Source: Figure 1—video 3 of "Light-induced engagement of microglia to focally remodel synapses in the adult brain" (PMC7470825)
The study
The authors use two-photon imaging through a cranial window in the retrosplenial cortex of living, anaesthetised adult male mice. They make tiny laser lesions at or beside single synaptic structures and ask how microglia and synapses behave.

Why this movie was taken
It is the example of photodamage near an axonal bouton (Near-Bouton-PD), in a mouse with its microglia intact. A laser line about 1 µm long (850 nm, 1 s) was placed about 0.5 µm from a chosen bouton, to avoid hitting the imaged axon directly. Green is EGFP in a subset of cortical pyramidal neurons (Thy1), here an axon with boutons; red is tdTomato in microglia (Cx3cr1); yellow is overlap of the two. According to the caption an orange line marks the laser target. Single panel; the printed clock is in minutes: 0' is before the damage, then 10' to 120' after it, imaged every 10 min. The file repeats frames (about 27 distinct of 449). No scale bar is seen in the frames supplied.

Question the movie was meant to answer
What, if anything, happens to the axon, its boutons and the nearby microglia over 2 h after photodamage beside a bouton?

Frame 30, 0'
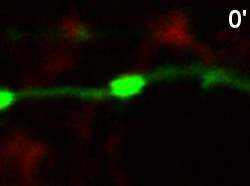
A cortical pyramidal axon runs intact through the retrosplenial neuropil, carrying presynaptic boutons on a thin shaft. Cytosolic EGFP reports local volume, so the brightly filled central bouton and another cut off by the field edge stand out from the dim shaft between them. Boutons like these typically hold vesicles and mitochondria and release glutamate onto postsynaptic spines, but neither vesicles nor partners are labelled here. A smaller, dimmer, angular swelling further along may be a weak bouton or a short side branch.

tdTomato shows pieces of microglia around the axon, probably branches and branch points, since no clear soma is in view. One thicker piece sends thin arms toward the axon, one ending near the small swelling and a very faint one approaching the central bouton. This could be ordinary contact: microglia in healthy cortex constantly extend and retract processes, sampling synapses. That baseline motility does not appear to need P2Y12; the receptor matters for directed movement toward ATP and ADP [PMC7769883]. At two-photon resolution, overlap cannot prove touch.

At this pre-damage baseline, the shaft is continuous, without beading or breaks, and no microglial process visibly engulfs a bouton. The lesion will injure the tissue about 0.5 µm from a bouton, testing whether microglia respond to so small an injury and whether the bouton and axon survive.

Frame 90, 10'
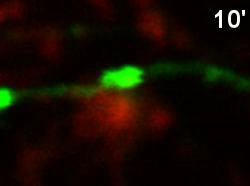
Within 10 minutes of the injury, a microglia has probably sent a process to the damaged site. A broad tdTomato-filled mass with a fainter stalk trailing away now abuts the central bouton and adjoining shaft, where only faint fragments lay before. In other cortical injuries, leaked ATP and its product ADP draw processes through P2Y12, at about 1-2 µm per minute or slightly faster under isoflurane [PMC6513965], so extension is fast enough; no soma need migrate. The mass lies across the bouton from the laser target, perhaps because the process came from that side. Lesion autofluorescence could add to its diffuse glow, but microglia-depleted companion movies with the same kind of lesion show no comparable signal in this channel, so microglia are the likelier source.

The two thin arms seen at baseline are gone, so those contacts were transient or left the focal plane.

The axon survives this first interval. The bouton stays EGFP-filled, arguing against gross membrane rupture, but it is longer, its profile is roughly 15% larger, and it has moved about 0.3 µm toward the laser target, away from the mass, while its neighbour has not moved. Local tissue swelling or pressure from the arriving process could displace it; a changed focal plane could contribute. Overlap at the shaft suggests close apposition; engulfment is not shown.

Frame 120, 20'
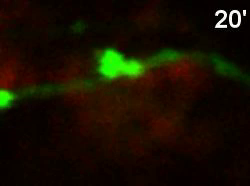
The injured bouton is swelling and being carried sideways while the axon stays connected. Its EGFP-filled profile is now roughly 45% larger than before the lesion, although the shaft toward the neighbour is slightly dimmer, so simple brightening does not explain it. It is two-lobed, with a smaller lobe in line with the shaft and a larger one bulging away from where the microglial mass lay. Osmotic swelling, cytoplasm moving in or actin-driven remodelling could do this within ten minutes; a twist could add to the new outline. The shaft just beyond it looks thicker and brighter, probably for the same reason or because that stretch has come into focus.

The bouton has also moved about 0.8 µm from its starting place and now lies across the original laser target. The distal swelling and a faint bouton beyond the target moved the same way by less, and the neighbour stayed put. Objects on both sides of the target moved in one direction, so tissue pulling in toward the lesion fits poorly; pressure or swelling from the microglial side fits better, though tilt is possible.

The microglial mass has not persisted as a compact body. Its peak tdTomato signal has more than halved, yet the average signal within about 2 µm of the target is unchanged, with dim, diffuse material under the bouton and patches along the shaft. The process has therefore probably spread into finer branches, or partly left focus, rather than withdrawn. The haze under the bouton also carries more of the EGFP-channel signal than other microglial pieces, so out-of-focus axon or lesion autofluorescence may contribute. No engulfment or EGFP loss is visible.

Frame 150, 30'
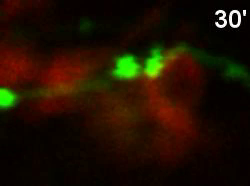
The injured bouton now resolves into two EGFP-filled bodies where there was one two-lobed swelling at 20', while a microglial process has reached the smaller one. The lobes may be separating by thinning of the neck between them, through cytoskeletal remodelling or pulling. EGFP signal between them falls to less than half of the lobes' level but stays brighter than the ordinary shaft; blur from the lobes adds to this, so a thin bridge is likely but not proven. A rotation could equally explain the gap. Both bodies stay bright, and the shaft is visible on either side, so there is no proof that the axon has been cut.

Microglial coverage has grown sharply. A process runs up from a thicker tdTomato-filled branch, with a fainter arc curving back under the shaft. Its signal overlaps the smaller body, most strongly at the lower edge, and the adjoining shaft, which suggests apposition but not engulfment. More microglial material flanks the shaft toward the neighbouring bouton, so the response is not confined to the target. Average tdTomato near the target is up by about a third since 20', which fits continued recruitment, probably sustained by ATP/ADP signalling, though pieces returning to focus could add to it.

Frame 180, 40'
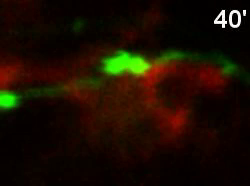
The injured bouton is one continuous EGFP-filled body again, so the axon was probably never cut here. The two bodies that looked separate at 30' are now broadly joined, with only a notch between the lobes. Severed ends rarely rejoin within ten minutes; a thin neck that refilled with cytoplasm, or a twist that had hidden it, explains this better, and weakens my suggestion that the lobes were separating. The shaft is still visible on both sides, without beading, though its junction with the bouton on the neighbour's side is dim.

The microglia has shifted its coverage. The process under the smaller lobe remains, and the faint arc seen at 30' is now a stronger tdTomato-filled arch along the shaft, ending in a thicker piece beside the small distal swelling. Material near the neighbouring bouton has thinned. The process is probably extending along the axon, though a focal shift could contribute. tdTomato now overlaps the whole smaller lobe, at about twice its level over the larger lobe and strongest on the underside. A process lying against, above or partly around that lobe would look like this, so partial wrapping cannot be excluded; the lobe keeps its EGFP, so it has not been removed.

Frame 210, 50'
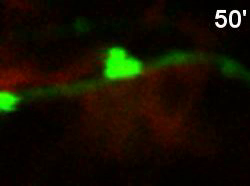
The microglia has probably drawn back from the shaft beyond the injured bouton within these ten minutes, while keeping some coverage below it. The tdTomato-filled arch and the thicker piece beside the small distal swelling have faded, and overlap on the in-line lobe is largely gone. A microglial band on the neighbouring-bouton side persists and the diffuse material under the bouton is nearly as bright as at 40', so general dimming is unlikely. The distal swelling also looks broader and softer, so a local focal shift could contribute. If retraction is real, contact is coming and going rather than progressing to engulfment; waning purine signals or ordinary process turnover could explain it.

The bouton has grown a blunt knob about 0.6 µm tall on its lesion side, away from the microglial material beneath it. Its two in-line lobes are now a single EGFP-filled body seated on the shaft, but the whole profile is larger than at 40', so it has changed shape rather than shrunk. Actin-driven protrusion could do this, as could rotation exposing a different profile; the knob resembles the lesion-side bulge of 20'. The shaft is now clearly continuous on the neighbour's side, strengthening the case against severing. The bouton shows no obvious EGFP loss, so it has outlasted this contact without visible removal.

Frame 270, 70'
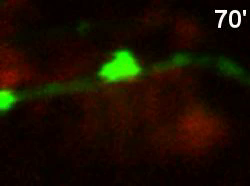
The microglia keeps rearranging its processes around the injured bouton without closing over it. At 60' a branched tdTomato-filled web lay beneath the bouton, overlap returned at its in-line lobe, and a small tip touched the distal swelling. By 70' that tip is gone, the web is fainter, and the band leading toward the neighbouring bouton has shrunk to a patch beside that bouton. A rounder mass now sits away from the axon, perhaps a retracted branch or one entering focus. Thin overlap along the bouton's lower edge and adjoining shaft suggests residual contact, so my 50' reading of retraction was at most temporary.

The bouton's knob on the lesion side was still there at 60', when the bouton was notched again and its EGFP-filled profile reached its largest, about half as large again as before the lesion. By 70' the notch has filled, leaving a broad-based body with a peak where the knob was, still more than a third larger than at baseline. Sustained swelling with cytoskeletal remodelling fits this better than progressive fragmentation, though rotation may shape the outline. The shaft beyond it dims at the junction but remains traceable; a small swelling there has become more discrete, perhaps from local cytoplasm redistribution or sharper focus. A single such swelling is not evidence of degenerative beading.

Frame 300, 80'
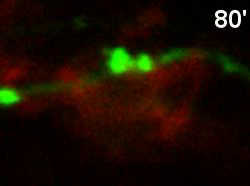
The microglia has re-extended along the injured axon, or come back into focus, while the bouton again takes a two-lobed form. The round mass of 70' is replaced by an angular branch point, closer to the axon, whose arms form an open loop up to the shaft beyond the bouton. This makes a branch node likelier than a retracted stump. More tdTomato-filled material crosses the shaft toward the neighbouring bouton. Overlap is limited to the underside of the lobes and parts of the shaft, so repeated apposition still fits better than engulfment.

The bouton's larger and smaller EGFP-filled lobes are joined by a dim bridge. That supports the thin-neck explanation for the gap at 30', and the repeated alternation argues against progressive fragmentation. Reversible cytoskeletal remodelling is possible, but the neighbouring bouton also changed outline, so a shift in position or focal plane probably contributes. The shaft dims at both junctions, yet remains traceable without widespread beading.

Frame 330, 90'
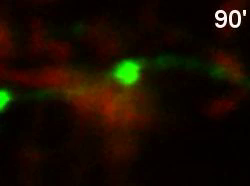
The injured bouton's swelling has apparently ended: it is now one rounded EGFP-filled body without the separate smaller lobe seen at 80'. Its profile is about a third smaller than at 80' and roughly 20% below its pre-lesion size. Merging of the lobes alone would conserve volume, so it cannot easily account for this; cytoplasm may have drained into the shaft, the small lobe may have been lost, or it may lie behind the other along the optical axis. Focus is a serious alternative, because the shaft is also fainter on both sides. The bouton has also slipped back about 0.4 µm toward its original place. The shaft stays traceable, without a row of beads to suggest degeneration.

The microglia has shifted its coverage: the open loop and branch point are gone, and a thicker tdTomato-filled band crosses the shaft from near the neighbouring bouton and extends beneath the injured bouton. Another piece overlaps the distal swelling. Continued process turnover probably drives this, though refocusing could contribute. The diffuse overlap beneath the bouton could be out-of-focus axonal signal; no discrete EGFP-filled inclusion shows uptake, and the microglia does not enclose the bouton. Small bites could still be missed: in cultured hippocampus, microglia nibble presynaptic pieces averaging only 0.25 µm [PMC5964317].

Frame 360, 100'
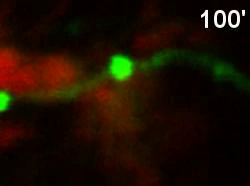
The axon is holding together 100 minutes after the injury: its shaft can now be followed from the neighbouring bouton, through the injured one, and past the distal swelling. The faintness at 90' was therefore probably focal rather than early degeneration, although some cytoplasm may also have moved back into the shaft. The injured bouton remains a single rounded EGFP-filled body of the same size as at 90'. Because the shaft and distal swelling have sharpened while the bouton has not regained its area, poor focus alone no longer explains the smaller profile. Its earlier swelling has probably subsided, though a lobe hidden along the optical axis is not excluded.

The microglia has massed beside the shaft near the neighbouring bouton, on the lesion side, where tdTomato has more than doubled and the band of 90' is now a thick, two-lobed body. It is at least 3 µm long, running out of view, and under 2 µm thick, so it is slimmer than a typical microglial soma. This could be a swollen process or branch node, cytoplasm drawn in from other branches, or a thicker part of the cell entering focus. Meanwhile its material beneath the injured bouton has thinned, and the piece over the distal swelling is gone. The microglia borders the shaft, but no EGFP-filled inclusion shows uptake.

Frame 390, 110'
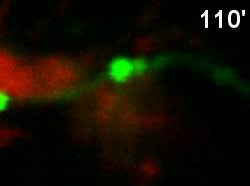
The injured bouton has regained a smaller EGFP-filled lobe, on its far side from the neighbouring bouton and in line with the shaft. Loss of the small lobe, possible at 90', is therefore unlikely: cytoplasm has probably refilled a local swelling, or rotation has exposed a lobe hidden along the optical axis. The main body keeps nearly the same size and brightness, so the lobe is not clearly a fragment split from it, and the whole bouton stays below its size before the lesion. The shaft beyond has a dim junction and a fainter, softer distal swelling, but stays traceable without a row of beads; a small focal shift may contribute.

The microglial mass near the neighbouring bouton persists with its two lobes and about the same tdTomato signal, so this is a more stable placement than the earlier shifting contacts. Beneath the injured bouton, tdTomato-filled material has gained a short side arm while its trailing process has faded to an isolated patch, probably continued branch remodelling. The microglia still does not enclose the bouton, and no EGFP uptake is visible.

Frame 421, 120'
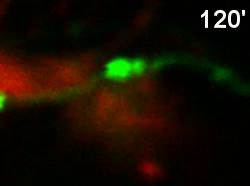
The axon and its injured bouton have survived two hours after the nearby lesion. The lobe that reappeared at 110' is brighter and rounder, while the main EGFP-filled body is slightly longer and flatter. Both stay joined, so cytoplasm has probably redistributed within one living varicosity. Its profile is back near its size before the lesion, and the enlargement of roughly 20' to 80' has not left a lasting swelling. Its displacement has lasted: it still lies about 0.7 µm toward the laser target, while its neighbour has hardly moved. The shaft is continuous and the distal swelling crisper, so sharper focus may account for part of the latest change and for the earlier dimming.

The microglia keeps its two-lobed mass beside the shaft near the neighbouring bouton. Beneath the injured bouton its web has brightened and spread slightly toward the smaller lobe, while the small piece above that lobe has gone.

Across the movie, microglial coverage came and went without visible engulfment or bouton removal. That fits surveillance or containment better than phagocytosis of the whole bouton, but nibbling below the resolution limit cannot be excluded. Protection is a guess, and EGFP cannot show whether the synapse still transmits.

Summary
A cortical pyramidal axon carries boutons on a thin shaft, and microglia patrol around it with motile processes that in other injuries are directed toward ATP/ADP through P2Y12 [PMC7769883]. At 0', the EGFP-filled shaft was intact and only thin microglial arms lay nearby. By 10', after the lesion, a broad tdTomato-filled mass abutted the injured bouton, probably an arriving process. It had spread into dim material by 20'; a process reached the bouton at 30', an arch followed the shaft at 40', and coverage peaked at 30' to 40', thinned at 50' and 70' and partly returned at 80' to 90'. At every later time, average tdTomato near the target stayed above its 0' level. From 100' to 120' a mass persisted near the neighbouring bouton, with a web beneath the injured one. The bouton's profile grew by roughly half (20' to 60'), stayed enlarged to 80', then fell about 20% below baseline (90' to 100') and returned close to it by 120'. Meanwhile it showed in-line lobes (30', 40', 80', 110', 120') and a blunt lesion-side bulge or knob (20', 50' to 70'). A gap at 30' had closed by 40', so severing is unlikely. Swelling, remodelling, rotation and focal shifts may all contribute.

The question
The movie answers partly. The axon and bouton survive: the shaft is continuous at 120', the bouton is still EGFP-filled, and no frame shows a row of beads or lasting fragmentation. The bouton swells temporarily and changes shape (0', 60', 90', 120'), and it is displaced for the rest of the movie (20', 120'). Microglial signal increases beside the axon after the lesion and repeatedly touches or nearly touches it (10', 30', 40', 90', 120'), without visible engulfment or EGFP uptake; bites near 0.25 µm, as reported in cultured hippocampus [PMC5964317], would be easy to miss. In the study's companion movie of a lesion beside a bouton in a microglia-depleted mouse, the axon and targeted bouton also remained at 120', so survival in this example does not show protection by microglia. It remains unclear whether the response is specific to damage, since there is only one pre-damage frame and no unlesioned control here. Overlap cannot prove contact, and EGFP cannot show whether transmission continued.

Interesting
First, the injured bouton swells for about an hour, splits into lobes, puts out a knob about 0.6 µm tall on its lesion side, then subsides. This could reflect osmotic swelling, actin remodelling or cytoplasm moving between lobes and shaft. I have moderate confidence in the swelling, because the shaft toward the neighbour did not brighten with it, and low confidence in the cause. Part of the fall at 90' may be focal. Dense z-stacks with labelled actin and vesicles, compared with sham-imaged boutons, would test it.

Second, the injured bouton moves toward the laser target, about 0.3 µm by 10' and 0.8 µm by 20', and stays displaced at 120', while its neighbour stays put. It moves away from the microglial mass of 10'. A faint bouton beyond the target also moved the same way by 20', which fits pressure or swelling from the microglial side better than contraction toward the lesion. In a companion lesion beside a bouton the mass lay on the laser side and the bouton moved the other way, away from the mass. I am fairly confident of the shift but not of the cause, and tilt may contribute. Tracking several neighbouring axons in 3D, with and without microglia, would separate these.

Third, the late microglial mass settles toward the neighbouring bouton rather than centring on the injured one (100', 110', 120'). It might be a branch hub or response to a spreading signal, but chance placement is possible; confidence is low. An ATP sensor, P2Y12 blockade and repeated lesions would test it.

